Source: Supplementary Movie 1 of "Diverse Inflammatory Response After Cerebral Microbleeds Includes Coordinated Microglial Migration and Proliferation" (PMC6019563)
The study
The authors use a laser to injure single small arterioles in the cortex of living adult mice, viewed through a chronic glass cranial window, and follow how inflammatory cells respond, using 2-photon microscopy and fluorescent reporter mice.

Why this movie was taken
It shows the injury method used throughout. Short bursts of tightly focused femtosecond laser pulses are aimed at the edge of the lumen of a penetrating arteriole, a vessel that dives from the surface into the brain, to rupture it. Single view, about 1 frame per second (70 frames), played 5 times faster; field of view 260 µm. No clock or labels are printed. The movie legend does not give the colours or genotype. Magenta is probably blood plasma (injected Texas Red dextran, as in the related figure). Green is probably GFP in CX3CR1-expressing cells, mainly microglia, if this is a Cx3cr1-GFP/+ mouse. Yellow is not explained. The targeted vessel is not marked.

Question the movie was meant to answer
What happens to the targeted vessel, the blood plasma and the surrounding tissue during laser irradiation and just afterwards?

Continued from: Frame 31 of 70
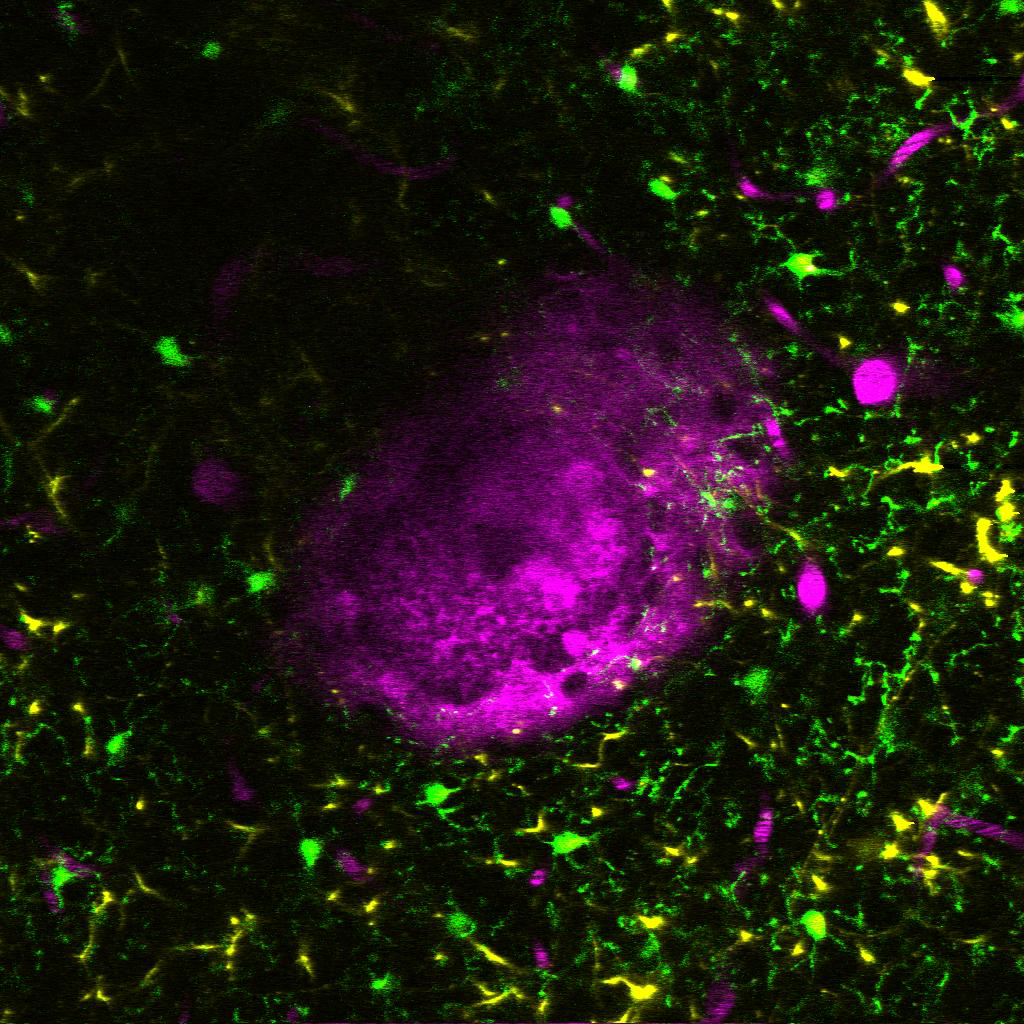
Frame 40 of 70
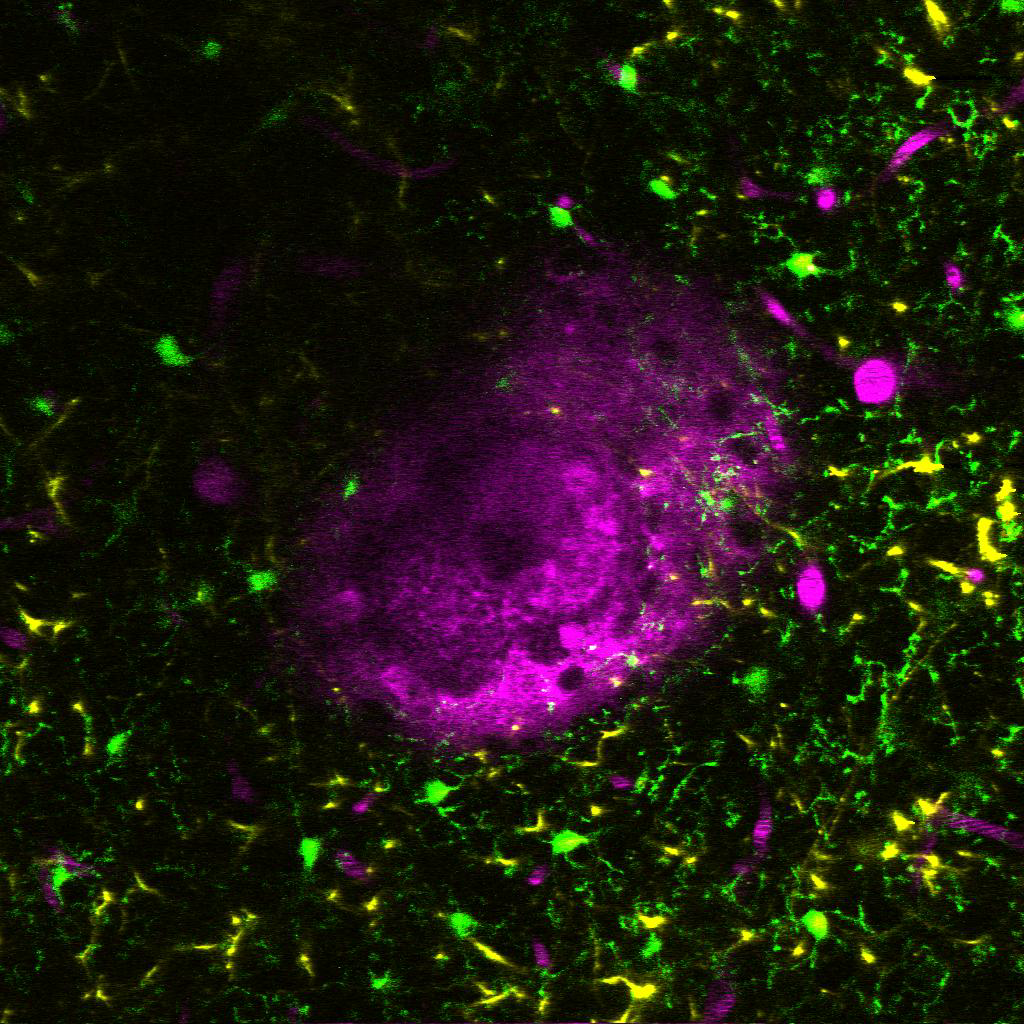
The blood-filled cavity is shrinking rather than merely stalling. Its lower rim moves another 3 µm inward over nine seconds, carrying the dark cell-sized body and the bright plasma around it, and the cavity outlined by the rim loses about a tenth of its area. The tissue stretched by the bleed is probably recoiling as the driving pressure falls; early clot contraction or a drifting imaging plane are alternatives.

Plasma outside the cavity still creeps outward by about 2–6 µm on the sharp-edged side and above, and the faint signal beyond those borders rises. The lower front holds still. Plasma is thus still entering the tissue, perhaps pushed out as the cavity closes, or by diffusion.

The dye-poor spot near the centre deepens into a rounded core about 15 µm wide, beside the place the lumen occupied. Changing plasma narrows to a crescent along one side, so flow is more confined. The core could be packed red cells, a forming clot, or red-cell-rich blood streaming from the break; this label can't separate them.

The engulfed capillary's plasma column is often striped, which favours passing red cells. Enveloped microglia keep their GFP and branches.

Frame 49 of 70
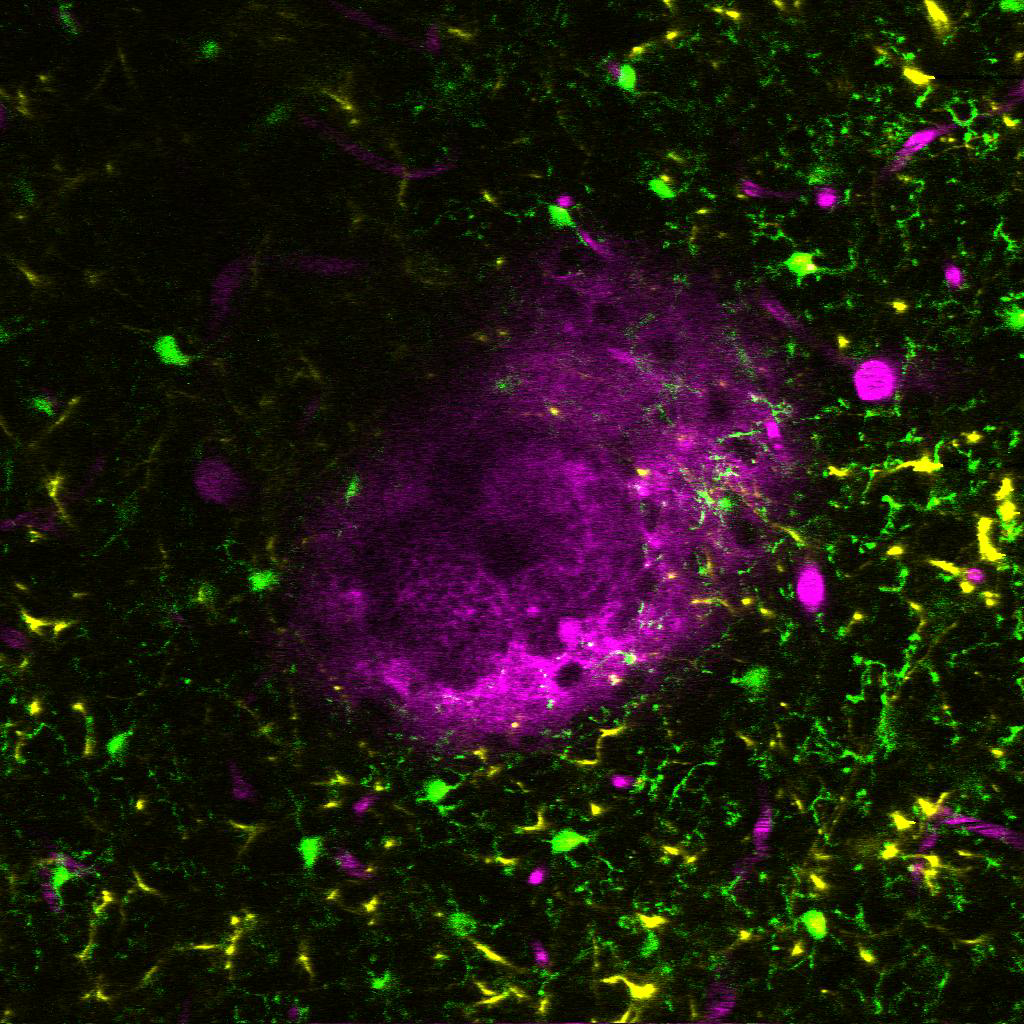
Fresh plasma is probably reaching the hematoma's interior more slowly, leaving blood richer in red cells. The crescent beside the dye-poor core fades by about a third, and the area where plasma visibly changes from second to second falls by about 40%. The lower rim stays bright, so general bleaching or uniform shading cannot explain this. The core keeps its place and the blood below it looks finely granular, which fits packed red cells, and perhaps early clotting, as the leak weakens.

The cavity continues to close, its lower rim moving about 2 µm farther inward. Plasma in the tissue creeps outward by about 1–3 µm on the sharp-edged side and above, while the lower front stays still. The two borders now part company: blood draws in while plasma spreads.

Above the pool, a capillary segment fills and empties from frame to frame, as does the engulfed capillary, which fits passing runs of blood cells. Enveloped microglia keep their GFP and branches. In the last few seconds one process tip on the nearest enveloped cell becomes distinct. It may be growing or only tilting into the plane; injury-directed processes advance about 2–5 µm per minute in other work (PMC6513965, PMC4424843).

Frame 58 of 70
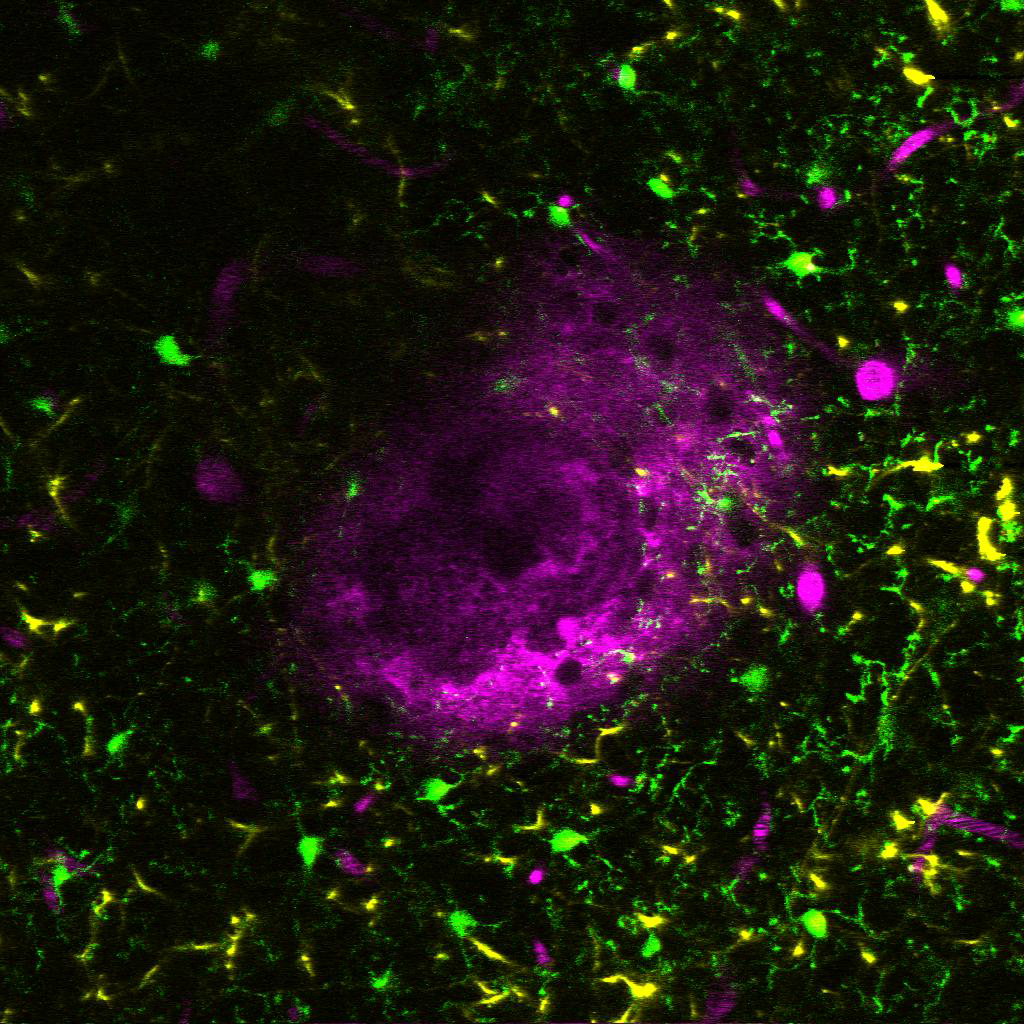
Flow inside the hematoma has shrunk to a small region, but it has not clearly stopped. An irregular plasma band forms within seconds along the lower side of the dye-poor core and then changes outline, too abruptly for diffusion. Even so, the area where plasma changes from second to second falls by nearly half, to a few spots near where the lumen lay. This could be a small remaining leak or blood running through the ruptured vessel itself; in a comparable study such vessels kept flowing (PMC3197572).

The cavity's lower rim and dark bodies move about another 1 µm inward, more slowly than before. Plasma in the tissue still creeps outward by about 1–3 µm on the sharp-edged side, and its faint signal there keeps rising. Concentric bands between the core and that side may be red-cell-rich and plasma-rich layers or early clot.

A larger vessel about 95 µm from the rupture has narrowed by about 14% since 21 s while its centre stays equally bright. It may be constricting, or the plane may be drifting along a taper.

The distinct process tip of the enveloped microglial cell brightens and edges toward the core by less than 1 µm.

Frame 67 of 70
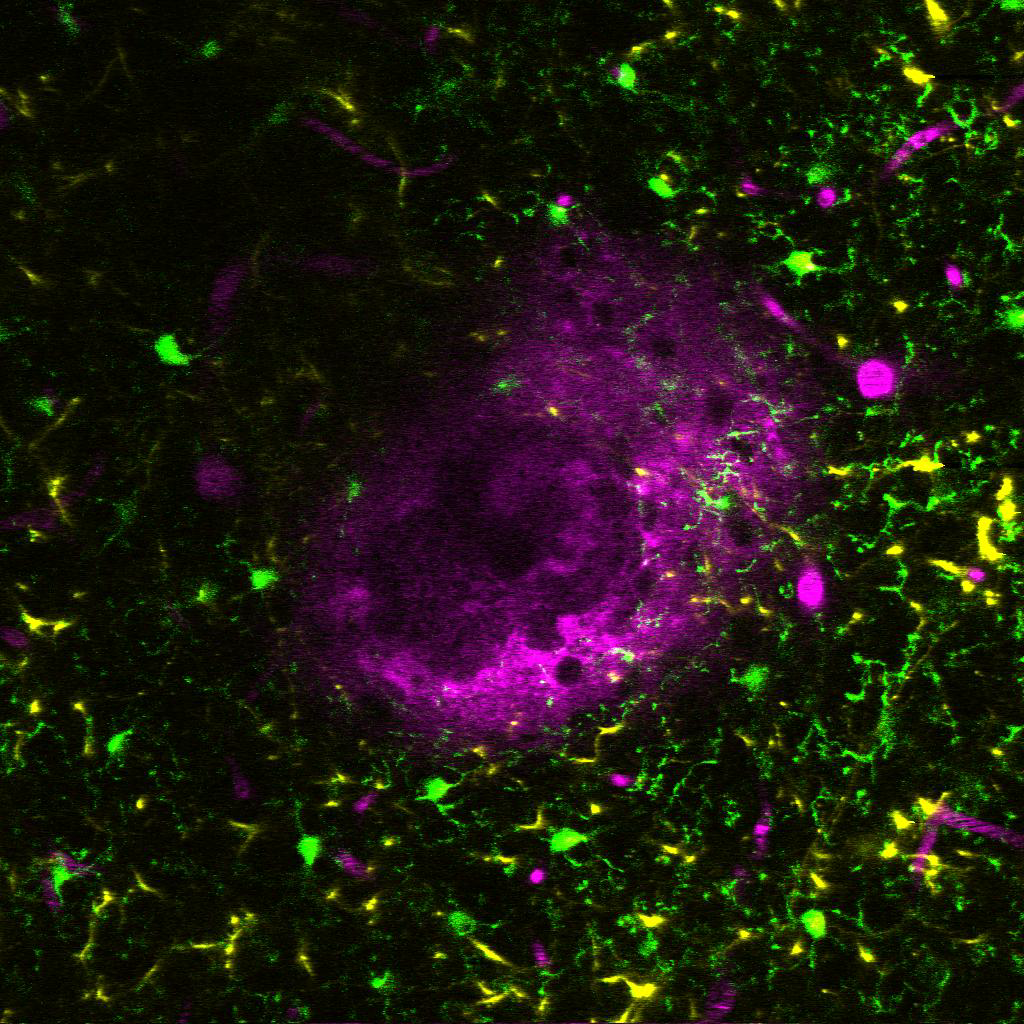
About a minute after rupture, the cavity is still closing very slowly, while plasma keeps seeping into the tissue. The lower rim and its dark, cell-sized body move about 0.5–1 µm toward the centre, so the recoil is nearly spent. On the sharp-edged side and above, the faint plasma signal beyond the earlier border still rises, by diffusion or residual pressure.

The dye-poor core stays in place. Beside it a small plasma spot within the footprint of the former lumen still brightens and dims over seconds, so blood probably still moves there, through a small leak or the vessel itself. Most of the remaining interior no longer changes measurably, as expected for packed or gelled blood.

Capillaries in the plasma-soaked tissue probably still carry blood. Two short segments, one at the upper rim and one deeper in, fill and empty within a second or two, so their loss in the latest frame is not tissue displacement. The vessel about 95 µm away continues to narrow, to roughly four-fifths of its width at 21 s.

The enveloped microglial cell's process tip brightens and edges slightly farther toward the core. Its direction suggests an early response, but a drifting plane could look similar.

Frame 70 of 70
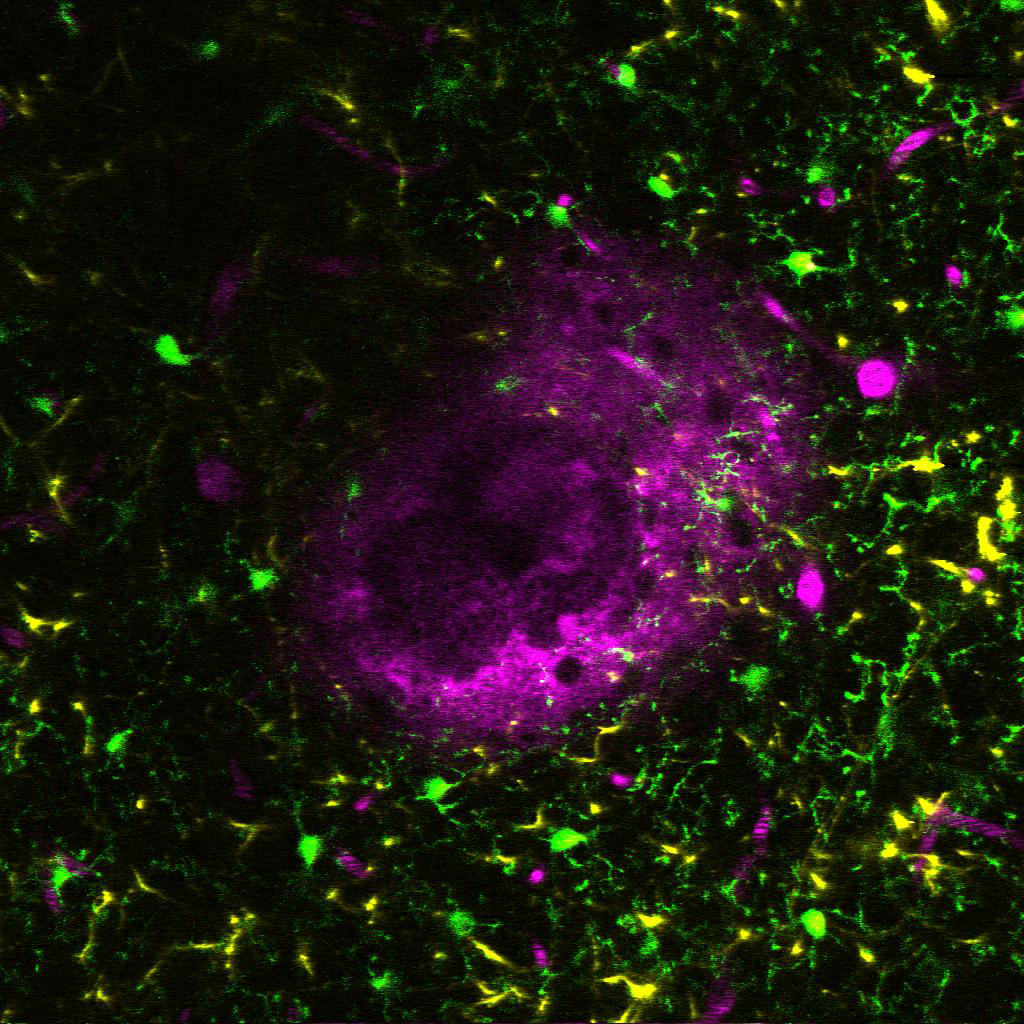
To the end, about 64 seconds after rupture, capillaries caught inside the plasma-soaked tissue probably still carry blood. Two short plasma columns, one beside a microglial soma at the upper rim and one deeper in, brighten again in the last second. Both had filled and emptied several times in the preceding ten seconds, which fits runs of blood cells passing, or brief stalls, better than movement of the tissue.

The cavity rim, the core and the plasma beside it hardly change in these three seconds, and most of the interior looks still.

Overall, the vessel wall failed within about a second. Blood pushed tissue aside on all measured sides while plasma ran ahead between the cells. At about 25 s the push ended and the cavity rim moved back inward, the cavity losing about a quarter of its area, while plasma went on creeping into the tissue and flow inside shrank to a small spot. In other mice with this injury, heparin enlarged the hematoma, so clotting normally limits it (PMC3197572); this label shows neither clotting nor complete sealing. One process tip of an enveloped microglial cell edged about 2 µm toward the core after about 41 s, which hints at a response but does not establish one.

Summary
Blood in the intact cortex stays inside sealed vessels, with resting, probable microglia branching among them. About 5 s in, the laser probably fired, and within a second the central vessel, about 16 µm wide, ruptured. Pressure-driven blood opened a pool averaging about 65–70 µm across, pushing microglia and capillaries outward. The pool reached about 80 µm by 8 s and about 135 by 90 µm by 21 s. Tissue moved outward by similar amounts at all measured borders, while plasma ran ahead of it between cells, fastest on one side, enveloping microglia and dye-excluding bodies. At about 25 s the push ended and reversed: the rim of the blood-filled cavity moved inward by up to about 10 µm, and the cavity lost about a quarter of its area by 69 s. Plasma nevertheless kept creeping outward into the tissue on the infiltrated sides. Flow inside narrowed to a small spot near the former lumen, beside a dye-poor core. Capillaries inside the plasma-soaked tissue filled intermittently to the end. Enveloped microglia kept GFP and branches; one process tip edged about 2 µm toward the core.

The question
The movie answers this partly. It clearly shows the targeted vessel intact in frames 1–6 and ruptured in frame 7, its lumen lost within escaping blood. Plasma and blood push tissue outward until about frame 25, with plasma also infiltrating between cells from frame 9. After that the cavity draws in, fastest at first and nearly spent by frame 67, while the plasma rim still spreads faintly. Surrounding vessels mostly keep plasma, though nearby capillaries are shifted or squeezed. The movie does not show the break itself, prove that the vessel is an arteriole, or show whether it clotted or sealed; in other mice with this injury the ruptured vessel kept flowing and clotting limited the bleed (PMC3197572). Shading by blood and vertical tissue movement limit what can be said about fading structures. One minute is too short to judge inflammation.

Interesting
The cavity shrank while its plasma rim grew. Falling pressure with elastic recoil, plasma draining into the tissue, or early clot contraction could explain this. I am fairly sure of the reversal in this plane, less sure of a volume change; fast volumetric imaging with heparin or platelet inhibition would separate these.

Second-to-second change in plasma narrowed from most of the interior to a spot near the former lumen, next to a dye-poor core that formed by about 27 s and stayed. The remaining spot could be a leak or flow through the vessel itself, and the core could be packed red cells or clot. The shrinkage is clear, the identities are not; platelet and fibrin labels and line scans of the vessel would test them.

A vessel about 95 µm away narrowed by about a fifth between 21 and 69 s while its centre stayed bright. It could be constricting in response to the bleed, or the plane could be drifting along a taper. I am moderately sure of the narrowing, unsure of the cause; image stacks and blood-flow measurements would tell.

One process tip of an enveloped microglial cell brightened and moved toward the core from about 41 s, and that cell changed more than distant microglia. It may be an early directed response or a shift in focus. I am unsure; longer stacks with P2Y12 blocked would test it.

